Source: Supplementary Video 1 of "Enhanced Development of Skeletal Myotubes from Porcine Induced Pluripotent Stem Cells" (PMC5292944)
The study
The authors try to direct naive-type pig induced pluripotent stem cells (piPSC) into skeletal muscle in culture, using the GSK3B inhibitor CHIR99021, the DNA methylation inhibitor 5-aza-cytidine and an introduced MYOD1 fusion protein (MyoDER) that is switched on by estradiol. They then examine the structure and physiology of the resulting cells.

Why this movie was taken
It is part of the description of the living cultures during terminal differentiation. Cells went through expansion medium (RM-2), induction medium (IM-2, with estradiol and CHIR99021), then terminal differentiation medium (TDM, with CHIR99021, IGF-1 and an ALK inhibitor, without estradiol). The culture is at day 6, apparently counted from the start of induction. The caption calls the cells myotubes. Single-panel phase-contrast view, with no fluorescent marker; colours in the image do not report any label. No stimulus is described. Shown in real time; no clock or scale bar is visible, and the frame interval is not stated.

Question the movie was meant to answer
What, if anything, do the cells in this field do over time without applied stimulation, and does it differ between parts of the field?

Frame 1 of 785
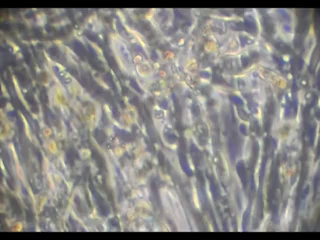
These are pig iPSC-derived cells pushed toward skeletal muscle. Estradiol-activated MyoDER should have turned on the myogenic programme during induction, and the terminal medium then favours cell-cycle exit, fusion and assembly of the contractile apparatus. In skeletal muscle generally, membrane depolarisation makes the sarcoplasmic reticulum release calcium, which lets myosin pull on actin; reuptake of the calcium relaxes the cell. Cultured myotubes can run this cycle without a nerve once their membrane is excitable and their sarcomeres are working, so an unstimulated recording asks whether any cells here have matured that far, and which ones.

At day 6 the culture is crowded and uneven. Long, narrow cells lie side by side in near-parallel bundles, especially in the lower half, the arrangement expected of aligning and fusing myogenic cells. Toward the upper centre the order breaks down among broader cells, some apparently vacuolated, and rounded, refractile bodies that are probably dying or detached cells and their remnants. Neither fusion nor striation can be resolved, so "myotube" rests on the caption and on shape. A still frame cannot show contraction; the test will be brief, repeated shortening with recoil, distinguishing cells that pull from neighbours merely dragged through shared attachments.

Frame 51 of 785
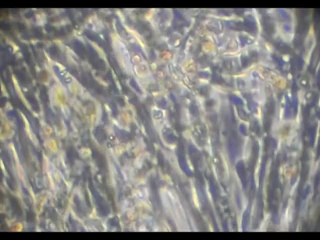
Part of the tissue is under uneven tension, though no cell has yet completed a twitch. In the disordered upper-centre patch, the rounded bodies and the cells holding them shift together toward the long pale cell beside them. Most of the movement comes early and it has not reversed by the end of this interval. The elongated bundles at lower right and the cells at the right edge stay essentially in place, so this is not the whole dish drifting.

The displacement is graded and some outlines sharpen, which suggests that the patch is also moving slightly in depth, although a small focus change could add to this. A contracting neighbour dragging these bodies through shared attachments is one explanation; recoil from an earlier contraction, or slow settling of loosely held material, are others. The rounded bodies themselves are probably passive passengers. Without a shorten-and-recoil cycle, calcium-driven contraction remains a guess, and the best-aligned cells are quiet so far.

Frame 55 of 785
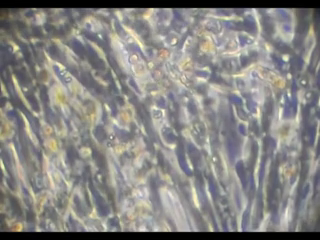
The disordered upper-centre patch now behaves as if a contractile pull had just switched on. Its rounded bodies, and the cells holding them, stay still at first and then jerk together toward the long pale cell within about three frames. The shift is largest in the patch, smaller in the elongated cells just below it, and almost absent at the left and right edges, so force is spreading through attached cells rather than the whole dish moving.

Such an abrupt start after a pause makes slow settling, which I considered earlier, a poor explanation for this movement. It fits a quick, myosin-driven shortening, probably set off by calcium release in one or a few differentiated cells. The pulling cell is still unidentified: the pale cell or a neighbour beneath it could be responsible, and the change in some outlines suggests a tilt in depth. No recoil has followed yet, so a complete twitch is not shown.

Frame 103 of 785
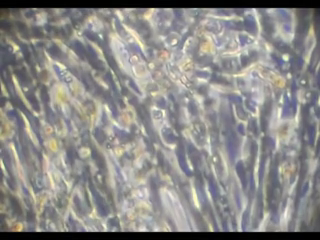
The disordered upper-centre patch now relaxes, completing the shorten-and-recoil cycle that was missing. Its rounded bodies stay displaced toward the long pale cell through about frame 75, spring back by frame 79 and drift a little further out by frame 89. They are then drawn part of the way in again by frames 95 to 103, a second and weaker pull. The granular bodies at the right follow both movements faintly, as dragged neighbours would. The cells beside the dark strand hardly move, so dish drift is unlikely.

The left is not silent either. While the patch holds still, a band of elongated cells and rounded bodies just inside the left margin slides along its own length at about frame 63 and eases back by about frame 79. The patch does not move at that moment, so the band probably has its own contractile cell.

A held pull followed by quick release fits calcium staying raised briefly, then being pumped back into the sarcoplasmic reticulum so that myosin lets go. Calcium is not measured, and the pulling cells remain unidentified.

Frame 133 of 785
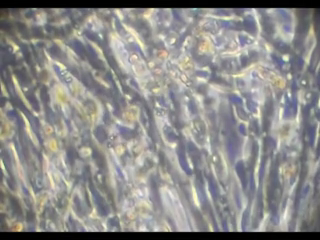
The upper patch relaxes from its weak second pull, then a stronger contraction loads the patch and the centre together. The rounded bodies ease back to rest by about frame 113. The vesicle-bearing cell beside the dark, elongated strand takes a small step at about frame 119. By frame 129 it and the rounded cell across the strand are both drawn toward the pale cell's lower end. The vesicles and the pale cell's dark tip change contrast, suggesting tilt or height change as well as sliding. At frames 125 to 129 the upper rounded bodies are pulled toward the pale cell from the other side, by a comparable distance. The left and right outer cells stay near their places.

The central cells did not move at all in the first pull, so an additional force source has probably become active rather than the same one simply repeating. Convergence from both sides points to a contractile cell in, beneath or beside the pale cell; the strand is a candidate, not proven. The abrupt onset fits a new calcium release driving myosin. Displacement persists at frame 133, without recoil yet.

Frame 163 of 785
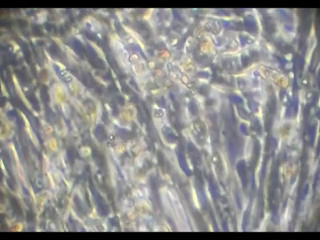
The central contraction partly relaxes, is renewed before it has finished, and only then lets go. The rounded cell beside the dark strand and the vesicle-bearing cell opposite ease back by about half at frame 143, are pulled in again by frames 145 to 149, and slip away from the pale cell's lower end between about frames 157 and 163. The upper rounded bodies reach their furthest point near frame 143 and return over the same release, by a similar distance. The vesicles regain their rings as tension falls.

Two activations that overlap fit slow calcium removal: in cultured human myotubes calcium decays about six times more slowly than in adult fibres (PMC4545874). Calcium is not measured here.

The right-hand cells do something different. At about frame 145 the granular bodies, their elongated neighbours and the spindle cell at the right edge shift outward, away from the centre, and move further by frame 163. In the earlier pulls they were dragged inward, so this probably reports another contractile cell near the right margin. The cells at the upper left also shift toward the top edge from about frame 153.

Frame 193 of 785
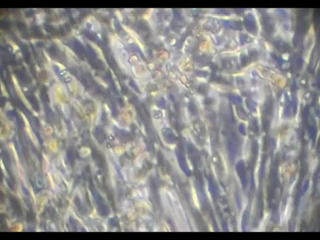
The right-hand pull lets go and the upper patch fires, while the centre finishes relaxing. The granular bodies, the pale flattened cell below them and the elongated cells beside them stay displaced outward through frame 171. By frame 173 they jerk inward, back to about the position they held before frame 145, which makes this mainly a release. In the same step the upper rounded bodies are pulled toward the pale cell; they let go between about frames 181 and 187, and are drawn in again at frame 193.

The rounded and vesicle-bearing cells beside the dark strand reach rest by about frame 169 and stay there, with the vesicles still crisply ringed at frame 193. The upper patch can therefore shorten twice without the centre, as in the first pull. The left-hand band makes another brief slide along its length at frames 185 to 191 and returns by about frame 195, separate from either patch pull.

Activity in at least three places with different timing suggests several contractile units, each probably triggered by its own calcium release. The right-hand release and the patch's pull coincide, so mechanical interaction between them is possible.

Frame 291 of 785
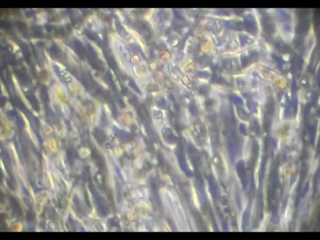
The active regions release and fire out of step, and then the whole culture rests. The upper patch holds its pull through about frame 207 and springs back by frame 211. At that moment the right-hand cells are pulled outward beyond their resting position; they ease back by about frame 235, then shift outward again at about frames 237 to 249. Outward shift beyond rest is not simple recoil, so the right margin probably contains its own contractile cell.

The left-hand band also contracts by itself. Its elongated cells and rounded bodies slide along their length at about frame 233, stay displaced to about frame 245 and return by frame 253. The upper patch and the cells beside the dark strand are still throughout, so nothing nearby is visibly dragging the band. The cells at the extreme left margin move much less.

From about frame 260 to frame 291 nothing shifts appreciably. Low calcium and detached myosin would explain this rest. Irregular, unsynchronised activity suggests sporadic membrane firing in separate immature muscle cells rather than one pacemaker.

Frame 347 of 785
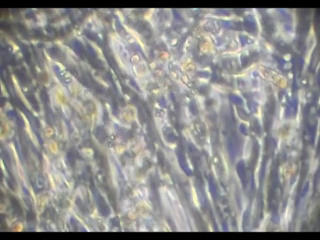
After its longest rest so far, the culture becomes active again region by region: right, then left, then centre. At about frame 323 the central cells slip slightly farther from the pale cell, and the refractile pair shifts with them, so its flicker is not wholly separate from tissue movement. The right-hand cells are pulled outward from about frame 333 to frame 343. The left-hand band begins to slide along its length at frame 343. By frame 347 the bright rounded cell at lower left flattens and moves toward the strand, and the rounded and vesicle-bearing cells beside the strand are drawn toward the pale cell's lower end. The vesicles lose definition and the pale cell's dark tip fades, suggesting tilt.

The left-hand band starts first and has moved alone before, so it is probably not just being dragged by a wider central contraction. Its pull could help trigger or load the centre, or the two may merely have fired close together. The upper bodies move only a little. The onsets do not form a regular rhythm, which favours sporadic membrane firing with local calcium release over a pacemaker. Recoil of the centre has yet to appear.

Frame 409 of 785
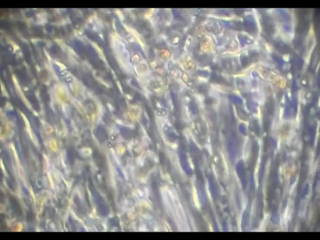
The central unit contracts repeatedly and hardly gets back to rest between contractions. The rounded cell beside the dark strand and the vesicle-bearing cell opposite are pulled furthest at about frames 363, 379 and 397, ease away from the pale cell's lower end at about frames 371, 387 and 405, and are drawn in again at frame 409. Only the release near frame 387 comes near full relaxation. Partial relaxation followed by renewed shortening fits closely spaced membrane firing, with each calcium release arriving before the last has been cleared, as expected if immature muscle removes calcium slowly.

The left-hand band holds its displacement to about frame 361 and eases by frame 371. The bright rounded cell at lower left comes part of the way back with it. The cells at the upper left then shift toward the top edge until about frame 393, possibly under a pull from another cell.

The right-hand cells settle and stay almost still, so the central series does not load them visibly. The upper bodies are also quiet until about frame 405, when they begin to shift slightly away from the pale cell.

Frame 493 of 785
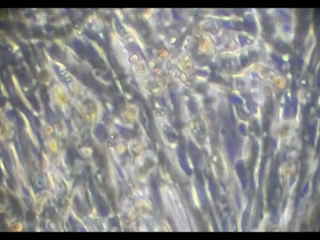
The upper patch is now pulled the other way, while the centre keeps contracting on its own schedule. Between about frames 409 and 423 the rounded bodies are carried away from the pale cell, well past their resting position, and stay out until about frame 449. Such an overshoot is more than recoil and probably reports a contracting cell toward the upper right. The patch also lay far out at frame 1, so its early slide may have been the end of a similar pull.

The centre is most displaced around frames 423 to 433, partly relaxes near frame 439, and shortens again by frame 451. At frames 449 to 461 the upper patch returns toward the pale cell while the left-hand band slides along its length. The centre then relaxes by about frame 473, and the vesicles' rings return. A new central contraction begins at frame 475, and the upper bodies are drawn toward the pale cell by frames 483 to 489; by frame 493 the centre is easing.

The regions thus oppose, alternate and sometimes join, which several separately triggered contractile cells explain better than one twitch spreading through attachments. Mechanical coupling among them still contributes.

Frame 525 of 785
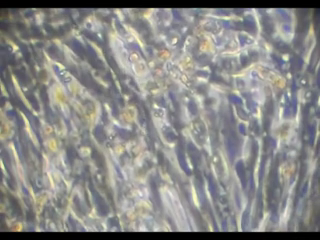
The centre and upper patch release, contract again together and release once more. The rounded bodies spring away from the pale cell at frame 497, and the vesicle-bearing cell beside the dark strand relaxes by about frame 499. At frame 505 the vesicle-bearing and rounded cells are drawn back toward the pale cell's lower end. By frame 511 the upper bodies are pulled toward the pale cell as well. Both sites hold to about frame 519 and let go by frame 525, when the vesicles regain their rings.

The centre starts about six frames before the patch, yet they release nearly together. Two units firing in close succession would do this, as would one contraction that loads the patch only after slack in its attachments is taken up. Calcium reuptake and myosin detachment probably end each hold.

The left-hand band and the granular bodies at right remain almost still, so this cycle stays around the pale cell and strand. With the series before it, it shows the central unit firing again soon after each release.

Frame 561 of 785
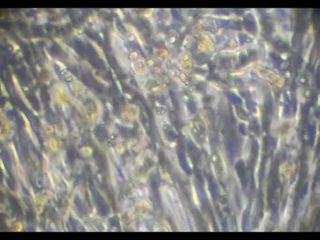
The centre and upper patch run through another contraction, and the right-hand cells then swing first outward and then inward. The cells beside the dark strand rest through frame 531. By frames 533 to 539 the rounded cell and the vesicle-bearing cell opposite have shifted toward the pale cell's lower end, the vesicles blur, and the upper bodies are drawn in from the other side. All let go by about frame 549, with crisp rings restored, and contract again from about frames 557 to 561.

The granular bodies at right ignore the onset of the first contraction. At frame 545, while the centre is relaxing, they are pulled outward, as they have been before. Between frames 555 and 561 they swing back past their resting position toward the field centre, as the upper patch and centre shorten. Outward and inward loading of the same cells needs forces from opposite sides: probably a contractile cell near the right margin, and then the central and upper units pulling through attachments or with another cell's help.

Closer firing suggests bursts of membrane excitation, each probably releasing calcium, with relaxation fast enough here to separate the contractions. The left-hand band remains quiet.

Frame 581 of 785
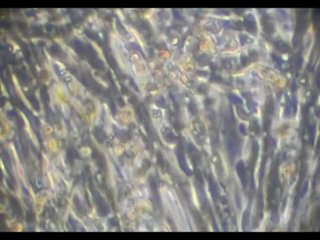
The centre, upper patch and right-hand cells now relax together, gradually rather than by a sudden slip. The rounded cell beside the dark strand and the vesicle-bearing cell opposite hold to about frame 565, then move away from the pale cell's lower end in stages and reach rest by frame 581. The vesicles regain crisp rings and the pale cell's dark tip reappears. The upper bodies return over nearly the same frames, reaching rest by about frame 575, and the granular bodies at right ease outward until about frame 581.

Shared, graded return suggests that these three regions were loaded by one joined contraction, or by cells whose activity ended together, with calcium probably being pumped back into the sarcoplasmic reticulum as myosin lets go. Mechanical coupling is therefore strong on this occasion, although the same regions have moved separately before.

The left-hand band behaves differently: it begins a brief slide along its length at about frame 561 and returns by about frame 577, while the others are already relaxing. That offset again points to its own source of force.

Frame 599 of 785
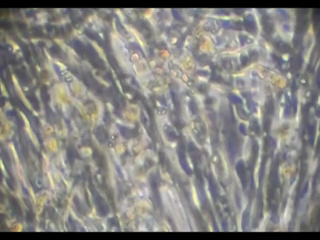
The central unit is reactivated almost without rest, and this time it builds its pull in small steps instead of one jerk. The rounded cell beside the dark strand and the vesicle-bearing cell opposite shift toward the pale cell's lower end by frame 584, advance a little further around frame 590, hold, then move again by frame 599. The vesicles lose their crisp rings at the first step, and the strand looks more bowed at the end. Cells just left of the rounded cell are drawn slightly the same way and change outline, probably tilting.

A staircase of tension fits repeated calcium releases that summate before relaxation is complete, or successive recruitment of neighbouring cells; calcium is not measured, so I cannot choose. The granular bodies at right stay put and the upper bodies barely move. The central unit can therefore pull substantially without visibly loading the right, which again makes a separate contractile source there plausible. No recoil has appeared yet.

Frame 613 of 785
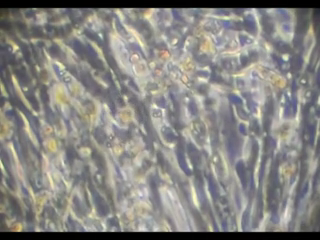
The central unit lets go, completing the contraction it had built up in steps. The rounded cell beside the dark strand and the vesicle-bearing cell opposite hold to about frame 603, begin to ease by frame 605, have lost roughly a third of their displacement by frame 607, and then spring away from the pale cell's lower end by frames 611 to 613. The vesicles regain crisp rings and the pale cell's dark tip reappears, as in earlier releases.

Release is quicker than the build-up but is not all at once. It therefore does not decide between summed calcium releases in one cell and several coupled cells that shorten at different times and relax close together. The dark strand also loses its dense, bowed outline as tension falls. That keeps it as a candidate contractile cell, although tilt or focus could contribute.

The refractile pair and the bright rounded cell at lower left follow slightly, probably as passengers. The upper bodies and the granular bodies at right stay still, so this whole contraction ran without visibly loading either, unlike the one before it.

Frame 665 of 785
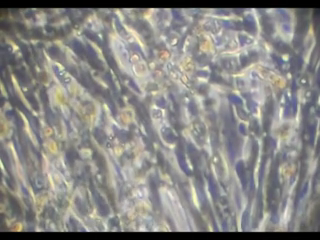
The culture's centre, upper patch and right side now rest after the burst that ended near frame 613, while the left-hand band stirs. The upper bodies and the granular bodies at right hold their positions. The rounded cell beside the dark strand and the vesicle-bearing cell opposite creep slightly farther from the pale cell until about frame 641 and then come back by about frame 651, probably as residual tension settles in their attachments.

In the band just inside the left margin, elongated cells and rounded bodies shift weakly along their length at about frames 635 to 647. At frame 665 they make a clear new slide, and the bright rounded cell at lower left moves with them. The upper bodies barely respond and the central cells do not, so the band is again moving independently.

About 50 frames without a central contraction, after a series of close ones, fit intermittent bursts of membrane excitability, with calcium probably kept low between them, rather than steady pacing. The renewed movement at left shows that this rest belongs to particular cells, not to the culture as a whole.

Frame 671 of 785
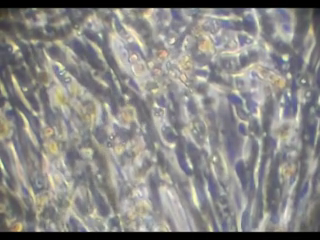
The central rest ends and a new spontaneous contraction loads the upper patch and the central cells together. Between frames 669 and 671 the rounded cell beside the dark strand and the vesicle-bearing cell opposite shift toward the pale cell's lower end, and the vesicles lose their crisp rings. The pale cell's dark tip shortens and fades, while the upper rounded bodies are drawn in from the other side. The granular bodies at right stay nearly in place, so neither drift nor focus alone explains this.

The left-hand band was already displaced at frame 665 and moves a little more now. It led the centre by about six frames, as it also did near frame 343. That order could mean that the band's pull stretches and helps excite the centre, or that both fired by chance; its other slides were not followed by a central contraction.

Structures on both sides converge around the pale cell, so at least one force-producing cell probably lies in or beneath it, perhaps continuous with the strand. Two units firing together remain possible. Onset after the long pause fits a fresh membrane discharge and calcium release reactivating myosin. No recoil has appeared yet.

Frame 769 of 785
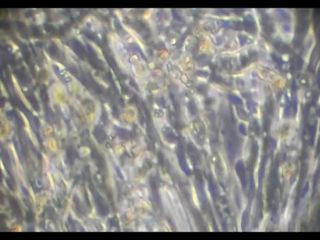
The central unit and upper patch complete the contraction begun at frame 671, then two more, while the left-hand band contracts between them. The first pull deepens to about frame 681 and releases by about frame 693, when the vesicles regain their rings. The band then slides along its length by itself at about frames 703 to 713, with the centre and upper bodies at rest.

The second contraction starts near frame 717. The rounded and vesicle-bearing cells are drawn toward the pale cell's lower end, the upper bodies are drawn in from the other side, and the pale cell's dark tip fades; the centre is back by about frame 735 and the patch rather later. A third follows at about frames 751 to 761 and is still finishing its release at frame 769. A weak movement of the left-hand band falls between these two, around frames 737 to 747.

Repeated convergence from both sides strengthens the case for a force-producing cell in or beneath the pale cell. Contraction and release within about 20 frames fit a calcium release followed by reuptake. The granular bodies at right barely move. Alternation of centre and left suggests separate triggers.

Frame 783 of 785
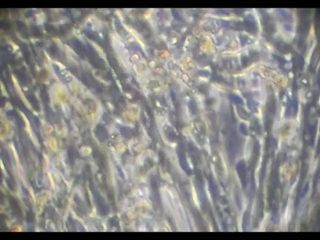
The central unit contracts once more just before the recording ends, and the right side is pulled outward at the same time. The rounded cell beside the dark strand and the vesicle-bearing cell opposite finish relaxing by about frame 773. They are drawn clearly toward the pale cell's lower end by frames 781 to 783, about as far as in earlier contractions, and the vesicles lose their crisp rings. The granular bodies at right shift outward from about frame 775 and further by frame 783, away from the centre. The upper bodies and left-hand band hardly move, so the field is not drifting.

The centre can therefore shorten without loading the upper patch, and the right is moving against it, probably under its own contractile cell. No recoil is recorded. Overall, some of these pig iPSC-derived cells shorten and relax repeatedly without stimulation, as expected if their contractile machinery works. Activity is irregular and spread over several sites: the centre, the upper patch, the right margin and the left-hand band, with little at the extreme left margin and lower right. Which cell generates each pull remains unproven.

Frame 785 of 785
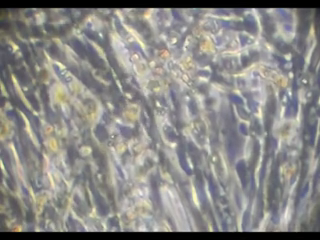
The culture does not visibly change over these last two frames. The rounded cell beside the dark strand and the vesicle-bearing cell opposite keep the positions they had at frame 783, and the right-hand cells stay displaced outward. The central cells therefore neither shorten further nor recoil. A pause this short is compatible with myosin still bearing load under raised calcium, but it cannot confirm it.

The contraction at frame 783 has a clear onset, but the recording stops before any release. The case for spontaneous, local and irregular contraction rests on the many complete pull-and-recoil cycles before it. The stillness at the extreme left margin and lower right shows only that cells there did not visibly shorten; they could be immature, unexcited or too firmly anchored to move.

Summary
Pig iPSC-derived cells shortened and relaxed repeatedly without applied stimulation. In differentiated muscle, membrane firing releases calcium, myosin pulls on actin, and calcium reuptake lets stretched attachments recoil. This probably happened here, although calcium, fusion and striation were not seen in this movie. At least four regions moved on their own timing, by roughly one percent of the field's width or less. The upper patch was pulled toward the pale cell at about frames 55–77, 125–157, 173–183 and 193–207, and often after frame 483. The cells beside the dark strand contracted at about frames 119–160, in a close series from 347 to 611 that often relaxed only partly, and again near 671, 717, 751 and 781. The right-hand cells were pulled outward at about frames 145–171, 209–230, 237–250, 333–343, 545–555 and at the end, and inward near 561. A band just inside the left margin slid along its length at about frames 63, 185, 233, 343, 449, 565, 665 and 703. The culture rested at frames 260–320, and apart from the left and slight central creep at 615–665. Rounded bodies were probably passengers reporting force from attached cells.

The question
Yes: the movie clearly shows spontaneous, reversible contraction, and it differs between parts of the field. The best pull-and-recoil evidence is at frames 55–79 (patch alone), 233–253 (left band alone), 583–613 (centre alone) and 717–735 (centre with patch). Cells at the extreme left margin and lower right move little. Aligned cells are therefore not all quiet. Other recordings in the study fit this picture: a spontaneously active day 6 field shows repeated calcium rises, about every 1 to 1.7 seconds, shared by some cells and out of phase in others, whereas a quiescent field stays flat until it is stimulated. They are different fields and cannot be matched to these pulls. The movie does not identify the force-producing cells, prove they are multinucleated myotubes, or show that quiet cells cannot contract. Pig muscle cultures from satellite cells also contract spontaneously (PMC4574010). The picture changes only about every four frames, so onset order within that window is unresolved, and frequency in seconds cannot be given without a stated frame rate.

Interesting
First, central contractions often restarted before full relaxation (frames 347–430), and one built in steps (583–603) before a quicker, two-stage release. Slow calcium removal could let activations sum: in human myotubes calcium decays about six times more slowly than in adult fibres (PMC4545874). Recruitment of coupled cells is the alternative. I am confident of the pattern, not the cause; calcium imaging with motion tracking would test it.

Second, regions fire alone, together and even in opposition: the patch was dragged away from the pale cell, past its resting place, at frames 409–449, and the right moved outward as the centre pulled at frame 781. Separate units with variable coupling are likely. Voltage or calcium imaging, gap-junction block and local cutting of attachments could separate electrical from mechanical spread.

Third, the left band led the centre by about four to six frames near frames 343 and 665, but its other slides had no such follower. Stretch from one cell might help excite another, or this may be chance; two cases cannot decide. Pulling the band with a micropipette while recording calcium in the centre would test it.

